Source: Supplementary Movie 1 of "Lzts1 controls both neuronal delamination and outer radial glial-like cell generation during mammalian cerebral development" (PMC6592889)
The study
The authors raise or remove Lzts1, a protein associated with microtubule components, in the embryonic cerebral wall and examine how neural progenitors and differentiating cells behave. Apical radial glia are elongated progenitors that contact the apical (ventricular) surface through an apical process.

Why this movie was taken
It is one of four live-imaging examples, three with extra Lzts1 and one control. Mouse embryos were electroporated at E12 with pCAG::Lzts1 (1.0 or 2.0 µg/µl; probably 2.0 here, as in the matching figure panel). Brain slices were cultured 8–24 h later and imaged by time-lapse confocal microscopy. Labelling was sparse: Lyn-EGFP marks the membrane and shows cell shape; H2B-mRFP, marking chromatin, is also listed. The movie is a single greyscale panel following one radial glia-like cell; the channel is not stated, and the cyan dots are not explained. The clock runs from 00:00 to 16:50 (apparently h:min), about 10 min per step. Scale bar 50 µm.

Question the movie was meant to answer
How do the shape and position of an Lzts1-overexpressing radial glia-like cell change over time, if at all, and does it divide?

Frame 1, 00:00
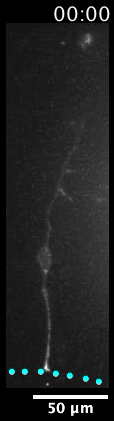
The cell is a radial glia-like progenitor spanning much of the early cerebral wall. Such cells are normally held at the ventricular surface by an apical endfoot, where a ring of cadherin-based adherens junctions backed by actomyosin joins it to its neighbours, while a thin basal process runs toward the pia. Their nuclei usually travel between these ends with the cell cycle, replicating DNA basally and returning to the apical surface for mitosis. Differentiating daughters must instead release or withdraw the apical process. The experiment asks whether extra Lzts1, a protein associated with microtubule components, upsets this balance between anchorage and departure, perhaps by acting on the endfoot's microtubules and the junctional actomyosin coupled to them.

At the start the cell is still bipolar and attached. Its membrane outlines an oval, interphase-looking soma about 75 µm from the ventricular surface, which the dots probably trace. An unbroken apical process reaches that line and widens into a bright foot, where membrane is concentrated, as expected for an intact endfoot. The basal process is fainter, carries short side branches and fades before any pial contact can be seen. The soma's depth fits either a basal phase of nuclear migration or early departure; one frame cannot distinguish them.

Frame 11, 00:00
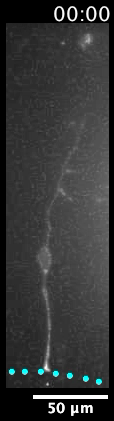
The cell has not changed, because the clock still reads 00:00 and this is the same biological moment. The soma, the unbroken apical process with its membrane-rich foot at the presumed ventricular surface, and the short side branches on the basal process all keep the same shape and position. The whole field is slightly brighter, including tissue outside the cell, so this is a display change and not more Lyn-EGFP reaching the membrane.

This view therefore serves only as the baseline. It cannot show whether the soma is migrating, whether the apical attachment is stable under extra Lzts1, or whether the side branches are growing or retracting. The next time points should help separate the two readings: in a cycling progenitor the soma should eventually return toward the apical surface to divide, whereas in a departing cell the apical foot should thin, let go or withdraw.

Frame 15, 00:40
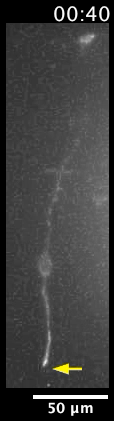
The cell appears to be letting go of the ventricular surface, which favours departure over a stable progenitor attachment. Its foot still spreads along the surface at 00:10, rounds into a membrane-rich bulb by 00:20, and ends at 00:40 as a narrow tip about 3 µm basal to its starting point. A small speck beyond the tip barely moves, arguing against slice drift.

A faint strand trails the bulb at 00:30 and is gone by 00:40. It could be a retraction fibre or membrane left behind; neuron-fated cells in chick neural tube shed their apical tip by actomyosin-driven abscission [PMC5653239], but no cut is resolved here. Extra Lzts1 probably loosens junctions or promotes contraction at the endfoot, although neither is labelled.

The soma, still interphase-like, shifts about 4 µm apically, so the apical process shortens from both ends. That could reflect contraction or slow nuclear migration. Basally, the lower forked side branch withdraws. The upper one now spans both sides of the process, so it is more likely a fine neurite crossing the cell than a branch of it.

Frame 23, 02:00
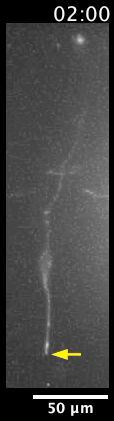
The cell keeps withdrawing its apical process, which strengthens the case for delamination. The tip pulls back about 9 µm in 80 minutes, unevenly: it creeps until about 01:20, then makes most of the move by 01:50. At 01:10 a membrane-rich bulb still trails a short oblique tail. The tail is drawn in as the end of the process straightens, so the tip was probably held by residual adhesions that resisted contraction and then gave way. The speck near the surface stays put, so this is not tissue drift.

The soma drifts another 2–3 µm apically until about 01:40, about 7 µm from its start, then turns round and is 3–4 µm back by 02:00. The reversal follows the tip's faster withdrawal, as if a process under tension had drawn the soma toward its anchor until the anchor yielded. A reversal this far from the surface makes a mitotic return of the nucleus less likely, and the soma tapers into the process without mitotic rounding.

The basal process remains, with a small new kink or swelling nearer the soma. Lzts1 may promote the contraction, but one cell without its control cannot show that.

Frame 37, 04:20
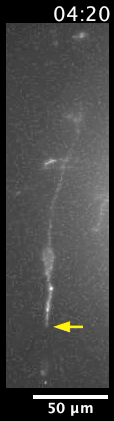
The cell has moved from loosening its apical end to steady withdrawal, drawing the tip about 19 µm basally in 140 minutes, somewhat faster than before. The soma continues its basal turn, moving about 7 µm by 03:20, and then slips some 3 µm back. The process therefore shortens mostly from its tip, and no apical mitotic return or division is seen.

The membrane-rich swelling leads the retreat, trailing a thin tail, most clearly at 03:10–03:30, that is later pulled in. This suggests contraction against weak residual adhesions, probably actomyosin-driven with microtubule shortening or reorganisation. Lyn-EGFP becomes concentrated in the shortened process, including a second swelling near the soma, consistent with membrane being gathered faster than it is recycled.

The basal kink briefly bears a side stub at 02:30–02:50, then disappears as that process straightens, so the cell keeps its basal process while losing apical reach. Near the abandoned surface, a hollow, membrane-outlined body about 8 µm wide appears from 02:10, brightest at 02:50, and shifts sideways past the old attachment site. No strand joins it to the retreating tip, so it is more likely a neighbouring cell or fragment than this cell's shed foot, though its origin is unresolved.

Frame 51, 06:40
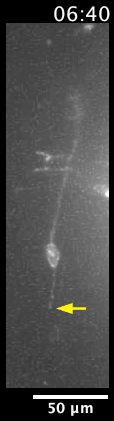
The cell now draws its apical membrane into and past the cell body while the process keeps withdrawing. The swelling in the process slides basally, reaching the apical end of the soma by 05:50. A compact bright mass then crosses the soma, lying at its apical pole at 06:10, at mid-soma by 06:30 and just into the basal half by 06:40, roughly 17 µm in an hour. It leaves a thin, beaded apical strand behind. Such directed travel is probably transport of clustered vesicles, or of Golgi or recycling membrane, around the nucleus along microtubules. In delaminating chick neurons the centrosome is retained in the withdrawing process [PMC5653239], so it may travel with this mass, but neither centrosome nor organelles are labelled.

The tip retreats about 12 µm, slowly until 05:50 and then faster, although the strand's faintness makes its exact end uncertain. The speck near the ventricular surface moves little until it fades. The soma shifts only about 2 µm basally and becomes compact; it still tapers into both processes, and no division is seen.

The basal process straightens, and fine fibres around it keep remodelling. Its hazy end appears farther basally, through growth or a change in focus. The cell is thus becoming basally polarised, as expected during delamination.

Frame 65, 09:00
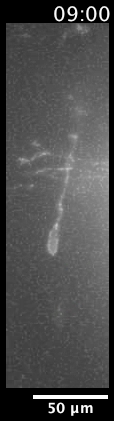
The cell finishes withdrawing its apical process and begins to move its body basally, so loss of the apical attachment is now followed by displacement. The bright membrane mass reaches the basal pole of the soma by 06:50–07:20, sits at the root of the basal process from about 07:30, and swellings then spread along the thickened process. The soma starts to advance only once this mass is ahead of it. In migrating neurons the centrosome and Golgi enter the leading process before the nucleus follows [PMC4289176]; this cell is probably reversing its polarity in a similar way, though no organelle or nucleus is labelled visibly here.

The apical process shortens slowly until about 07:30 and then faster. Only a thin, broken strand is left at 08:10, and by 08:40 the soma ends in little more than a blunt stub. Some of the strand could be too thin to resolve. A diffuse patch farther apically was present before the process disappeared and itself moves about 13 µm basally between 07:10 and 09:00, so it fits an out-of-focus neighbour better than a tip left behind.

The soma stays almost still until 07:30, then advances about 8 µm basally, becoming longer and narrower, probably through microtubule motors and actomyosin. No mitotic rounding or division is seen.

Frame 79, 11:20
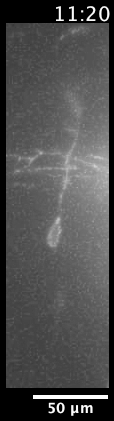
The cell has become unipolar, with only a basal process, and its brief basal advance has slowed almost to a stop. The soma moves about 5 µm basally, mostly in a short step between 09:40 and 10:20, and then barely shifts. A slow phase, a step and another pause resemble saltatory nuclear movement. The blunt apical stub is smoothed away and no apical process regrows, while the slender body broadens into a pear shape. This probably reflects relaxing traction around the nucleus; it is not full mitotic rounding, and no division is seen. A basal radial glia-like progenitor or a translocating neuron could both look like this.

A membrane-rich spot still marks the root of the basal process, keeping the cell polarised basally. Beyond it the process thins as its swellings disperse, so the earlier thickening was temporary, perhaps membrane in transit outward. Pial contact is not seen.

A small fork beside the process retracts by 09:50, whereas tangential fibres lengthen and multiply on both sides, crossing at one depth by 11:20. Their shared layer and spread suggest neighbouring neurites or axons, although some could still be branches of this cell.

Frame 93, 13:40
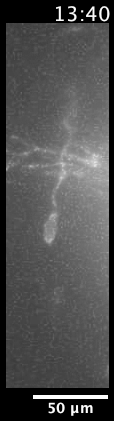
The cell has settled into a pause: it keeps its basal process but hardly translocates. The soma moves 3–4 µm basally, nearly all after 12:30, but the fibre layer and the swelling beyond it shift 1–2 µm the same way, leaving about 2 µm of its own advance. No apical process regrows, and the body stays an elongated oval without mitotic rounding or division. Extra Lzts1 has therefore not been followed here by steady migration once the apical process was gone.

The basal process, nearly straight until about 12:30, becomes wavy next to the soma by 13:40. A process pulled taut should stay straight, so traction on the cell body is probably low. Its stretch near the fibre layer also slides about 4–5 µm sideways, more than the soma does, so pushing by neighbours or local tissue shift could help bend it. Swellings appear along the process, and the one beyond the fibre layer brightens around 12:10–13:20 and then fades, perhaps membrane in transit. The far basal end also dims, but this could be a focus change.

The tangential fibres keep reshaping, and a bright patch gathers among them to one side. Such motile tips fit neighbouring neurites or axons better than stable branches of this cell, though their origin remains unresolved.

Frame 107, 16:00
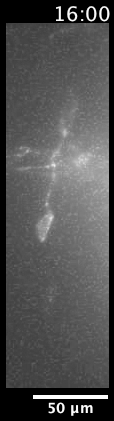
The cell remains detached and paused: its soma gains at most about 2 µm basally in 140 minutes, with no apical regrowth, mitotic rounding or division. It also slips about 4 µm sideways, but the basal process and the faint patch deep in the apical tissue move by similar amounts, so this is mostly tissue drift rather than migration.

The basal process stays bent beside the soma until about 15:00, then straightens by about 15:40 and becomes thin and beaded. Over the same period, from 15:10, the soma changes from a smooth oval to an angular, basally broadened body. Together these suggest renewed pull through the process, probably by actomyosin and microtubule motors, but too weak or too resisted to advance the nucleus. The slack at 13:40 was therefore temporary.

Farther basally, a membrane swelling condenses and persists, while another appears where the process meets the fibre layer, perhaps gathered membrane or local adhesion sites. The tangential fibres thin out, mostly on one side, yet the process persists, supporting their separate origin, although focus may contribute.

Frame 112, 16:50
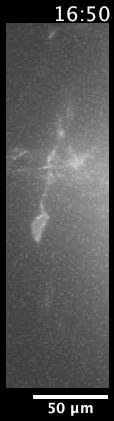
The cell ends the recording still detached and paused: its soma makes no clear basal progress in these 50 minutes, and its sideways shift of about 4 µm is largely shared by the basal process and the deep apical patch, so it is mostly tissue drift. No apical process regrows and no division is seen, so the interval supports lasting delamination rather than temporary retraction.

The soma keeps remodelling. By 16:50 its basal face is a broad, membrane-rich shoulder, and the process leaves it through a small tapered base. This probably reflects local cortical tension without effective nuclear translocation. The swelling at the fibre layer disperses after 16:10, making a lasting adhesion site there less likely, while the one farther basally persists.

Among the neighbouring fibres, the side patch becomes more branched, and a membrane-labelled fragment brightens near the pial side, unconnected to this cell. Lzts1 overexpression is thus associated here with apical withdrawal and limited basal displacement; neuronal fate remains untested, and causality needs the controls.

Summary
Apical radial glia normally stay anchored at the ventricular surface by an endfoot held in adherens junctions, while a basal process extends toward the pia. A cell that departs must release or withdraw its apical side. This cell began bipolar, with a membrane-rich foot at the presumed surface (00:00). By 00:40 the foot had narrowed and pulled slightly away. The tip then retreated unevenly, about 12 µm by 02:00 and just over 40 µm by 06:40. The soma first drifted about 7 µm apically, turned round at about 01:40 as the tip came away faster, and was 10 µm farther basally by 03:20, as if released from tension. Swellings of Lyn-EGFP membrane slid to the soma (about 05:50), and a bright mass crossed it to the basal pole (by about 06:50) and the root of the basal process (07:30). The beaded apical strand was reduced to a stub by 08:40. From about 07:30 the soma elongated and advanced basally, made a last short step at 09:40–10:20, and then largely paused while its basal process slackened (13:40), straightened (about 15:40) and became beaded, and its body turned angular (16:50). Contractile actomyosin and reorganised microtubules probably drove the withdrawal, but neither was labelled.

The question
The movie answers the descriptive question clearly for this one cell. The cell changes from bipolar and apically attached (00:00) to detached (02:00), with a shrinking apical strand (06:40), and finally to unipolar with only a basal process (13:40, 16:50). Its soma ends roughly 20 µm farther basally. No mitotic rounding or division is seen in almost 17 hours, though chromatin is not resolved. Lasting apical withdrawal fits delamination. In the companion control movie the foot stays attached, and the soma descends, rounds up and divides at the apical surface, so withdrawal is not the only behaviour these slices allow. In another Lzts1 movie a cell withdraws and later rounds up and divides away from the surface, so a later division here remains possible. Single examples cannot show how often Lzts1 causes this, and neuronal identity was not tested.

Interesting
First, much apical membrane seems to be recovered rather than shed, and the bright mass passes from apical process to basal pole just before the soma advances. I am confident of the movement but not of what moves: vesicles, Golgi or recycling membrane travelling with the centrosome are all guesses. In other migrating neurons the Golgi and centrosome lead the nucleus in this way [PMC4289176]. A small shed tip could be missed. Labelling endosomes, Golgi, ZO-1 and the centrosome would test this.

Second, detachment and translocation are uncoupled: lasting translocation waits until about 07:30, proceeds briefly, then stalls while the process bends (13:40). Losing the anchor may not be enough for sustained migration, or excess Lzts1 may hinder nuclear transport. The timing is clear, the cause is not. Imaging nuclei and microtubules across Lzts1 doses, with laser cutting of processes to measure tension, could separate these, with slice health checked.

Third, tangential fibres accumulate at one depth, where the basal process crosses them. They are probably neighbouring neurites that could guide or resist the cell, but their origin is uncertain. Two-colour sparse labelling with neuronal markers would show it.

